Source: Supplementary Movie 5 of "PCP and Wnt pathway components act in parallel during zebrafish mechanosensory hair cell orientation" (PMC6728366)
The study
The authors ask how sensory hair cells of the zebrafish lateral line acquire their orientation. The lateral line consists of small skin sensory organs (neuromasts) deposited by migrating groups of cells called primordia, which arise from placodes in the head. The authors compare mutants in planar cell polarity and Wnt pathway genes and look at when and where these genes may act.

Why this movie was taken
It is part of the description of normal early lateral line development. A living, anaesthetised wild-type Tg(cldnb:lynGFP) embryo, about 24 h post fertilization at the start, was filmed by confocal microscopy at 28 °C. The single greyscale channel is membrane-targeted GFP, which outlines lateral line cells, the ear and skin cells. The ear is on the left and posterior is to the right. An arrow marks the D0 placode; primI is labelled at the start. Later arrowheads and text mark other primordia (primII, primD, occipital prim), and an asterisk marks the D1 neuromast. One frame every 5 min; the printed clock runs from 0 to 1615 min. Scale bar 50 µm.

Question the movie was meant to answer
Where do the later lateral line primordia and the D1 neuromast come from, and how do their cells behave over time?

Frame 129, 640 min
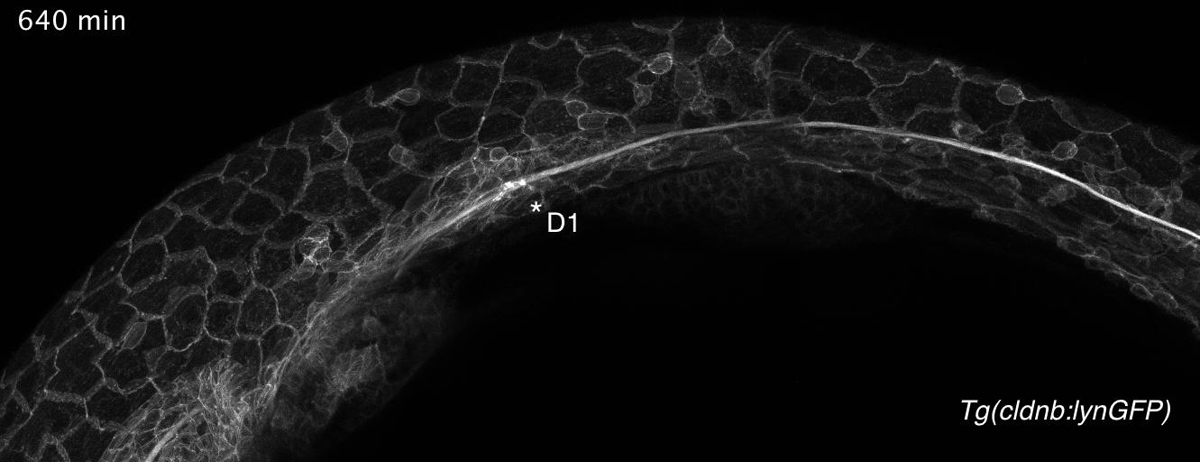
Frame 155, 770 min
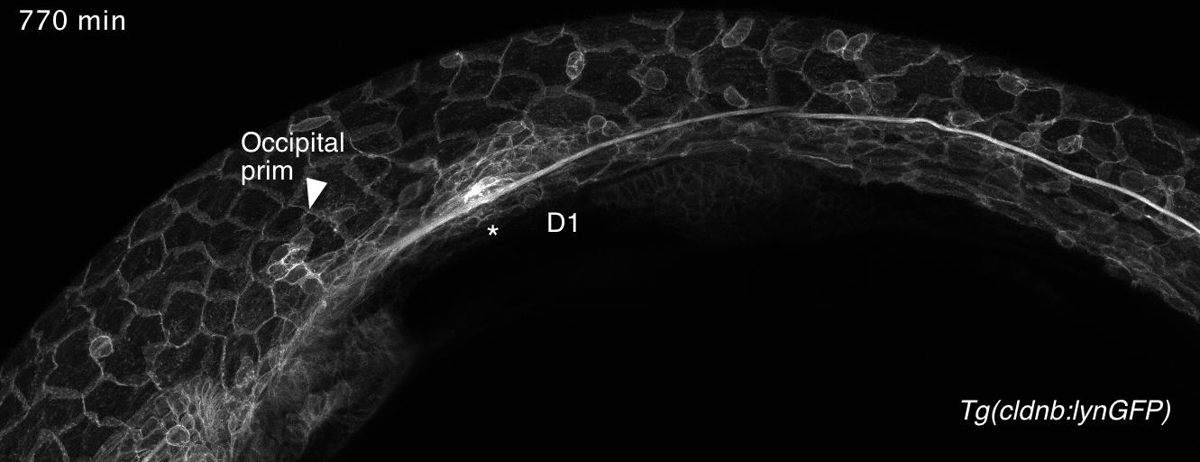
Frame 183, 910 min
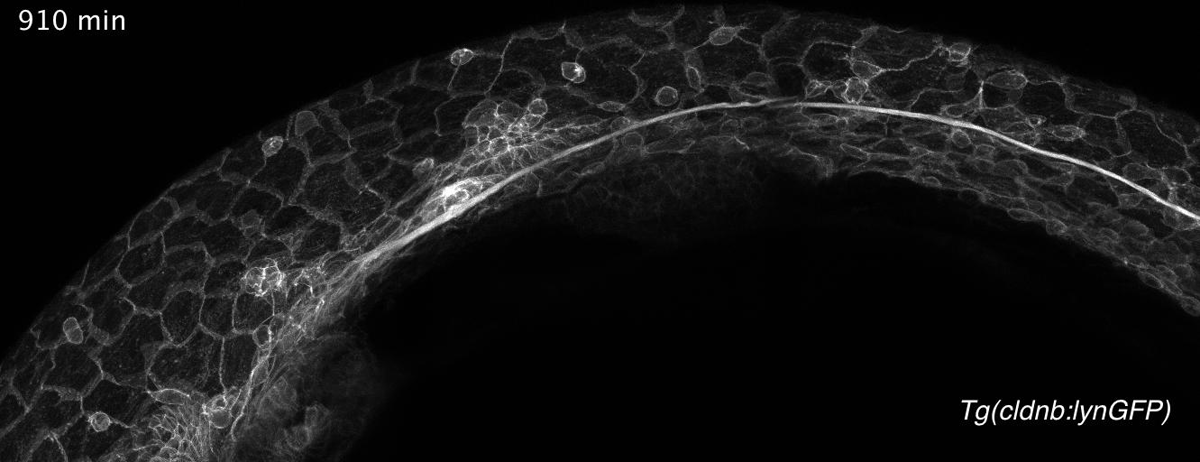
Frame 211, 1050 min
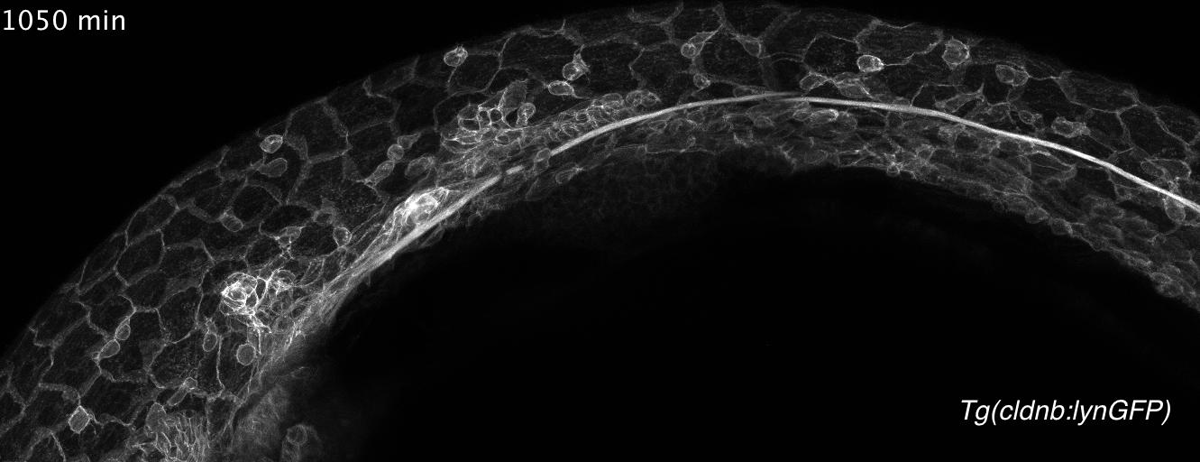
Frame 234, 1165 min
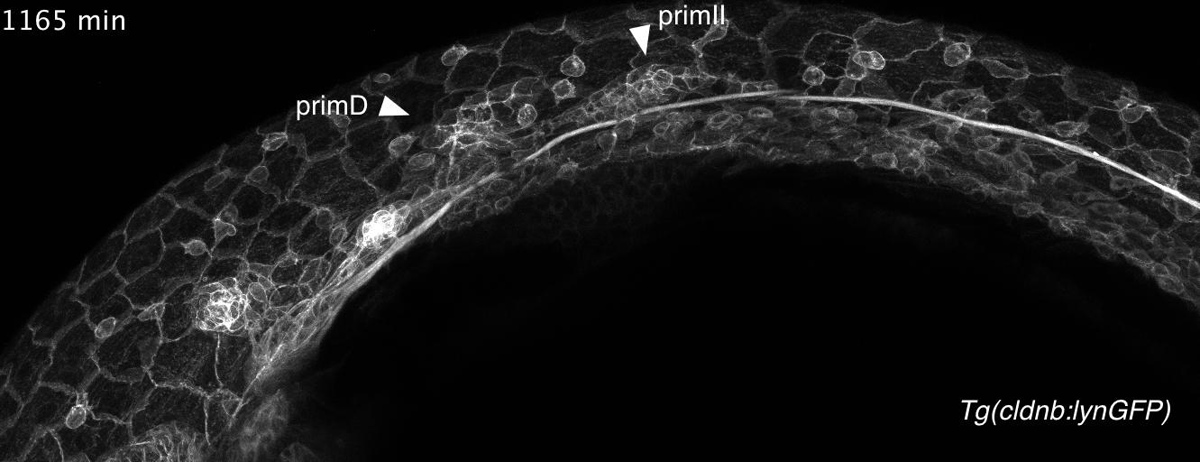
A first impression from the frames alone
The occipital primordium may gain a second batch of cells from the ear side. Seen: strongly outlined cells appear at the ear end of the strand by about 780 min. Similar cells then lie progressively closer to the occipital group (830-1015 min). By 1050-1105 min bright branches join its base and the group is clearly larger and brighter. Notes 5 and 7 considered strand-side recruitment, but these cells first appear much nearer the ear than the founders that divided at 445 min. Inference: the occipital primordium could be a composite of an early founder clone beside the strand and later cells from near the ear, possibly a different placodal territory from D0. That would bear directly on the origin question. Ionocyte-like skin cells or ganglion-associated cells passing through the same place are alternatives.

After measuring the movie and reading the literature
Cells from beside ear approach occipital organ
In one filmed zebrafish embryo, three successive small sets of cells moved from beside the ear up to the cluster that forms the occipital sense organ, but whether they become part of the organ, or come from a different source than its first cells, is untested.

The note asks whether the occipital primordium, the group that forms a sense organ behind the ear, gains later cells from the ear side. What the film cannot show comes first. I followed five cells in three waves. Only one, through one of its two daughters, could be followed by eye to contact without losing its identity, and none could be followed after contact. That one is also the cell most like an ionocyte precursor. There is no depth, lineage label or second embryo, so incorporation and origin are untested.

The approach itself is seen in all three waves. At 780 min two cells lie at the ear end of the strand. They leave it at 805-845 min and reach a skin-cell junction; a chain then forms and identities blur, with cells touching the group by 960-1000 min. A second pair follows at 985-1010 min and becomes the bright wedge at the base. A third cell divides at 1055 min and one daughter lies against the base by 1095-1105 min; the other is lost.

Measurements are mixed. Longer track segments give 6.6-11.8 um toward the group; one run failed at 1.9 um, forward and backward runs differ by up to 14 px, and the tracker leaves the last daughter short of where the eye puts it. Skin controls moved 1.1-3.8 um, and one beside the group 8 um. The group's own edge shifts about 16 um headward, closing part of the gap. Bright area rises from 167 to 604 um2, but brightness doubles too, and cells also enter from the trunk side.

A distinct second batch is not supported. An ear-end cell divides at about 380 min, some 26 um from the founder in the same strand and before the founder divides. The simplest reading (inference) is one headward strand supplying founders and later arrivals. Both project headward of the D0 arrow, though that projection is rough.

The paper derives the occipital primordium from D0, shows four stills and draws D0 reaching the ear. It does not describe how cells arrive. Occipital organs share the concentric wnt11 defect with D2, which argues against a mostly foreign origin but would not reveal a minority.

The strongest rival for wave 3 is the ionocyte precursor filmed with this reporter. Others could become nerve-associated cells, since the later stalk follows the same line. Gradual condensation of neuromasts is known in front of the ear. What is left as new is narrow: repeated approach of ear-end cells to this group in one embryo. Photoconverting them at about 700 min, with an ionocyte marker, would decide.

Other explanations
Not mutually exclusive, so figures do not sum to 1.
1) Separate placodal territory supplies a second batch. For: rough skin back-projection puts the later cells about 140 px (67 um) headward of the D0 arrow. Against: the founder also projects about 95 px (45 um) headward; continuous strand; no marker; the projection lands inside the ear outline, so skin and deep tissue slide. 0.12.
2) Ionocyte progenitors. Reported in the same reporter line: a precursor divides outside and the pair invades a neuromast (PMC11528218). For: wave 3 rounds, divides, a daughter arrives. Against: reported for mature neuromasts from skin; only 1 of 2 daughters seen to arrive; waves 1-2 are chain-like. 0.35 for wave 3, 0.08 for all.
3) No net recruitment: overlap in projection plus growth by divisions, trunk-side strand cells (visible from 790 min) and the group's own 16 um headward extension. Against: tracked cells move toward it and skin controls mostly do not. 0.25.
4) Glia, nerve-associated or interneuromast-like fate: the later stalk to the ganglion (f282-318) follows the same line. 0.2 for some of the cells.
5) Drift, saturation or splice artefact as main cause: 0.03.

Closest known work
Nearest: PMC6728366 (opened), the same embryo, assigns the occipital primordium to D0 without describing how cells arrive. PMC11528218 (opened): dividing precursor whose pair invades a neuromast, in cldnb:lynGFP; same behaviour as wave 3, but mature neuromasts and skin origin. PMC11844535 (passages opened): cldnb:GFP time-lapse of the anterior lateral line, where neuromasts condense gradually from a ridge; organs in front of the ear. PMC12824826 (passages opened): reviews migrating, condensing and budding modes. PMC3016277 (opened, no match). Left as new: three successive approaches of ear-end strand cells to the occipital group, one embryo. The source's refs 25 and 34 on D0, and Iwasaki 2020, were not read, so an earlier description cannot be excluded.

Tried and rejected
Kymograph: rising streaks at 800-880 and 1000-1040 min, but cells cannot be identified. Template tracking: slips between neighbouring cells, failed on f157-170, disagrees with the eye on the last wave-3 step; not used alone. Counting cells or divisions in the group: not possible in the projection, so the share of growth from recruitment is unknown. Back-projection to frame 1: lands inside the ear outline, rough only. 'First appear at 780 min': rejected. A wholly separate second batch: not supported.

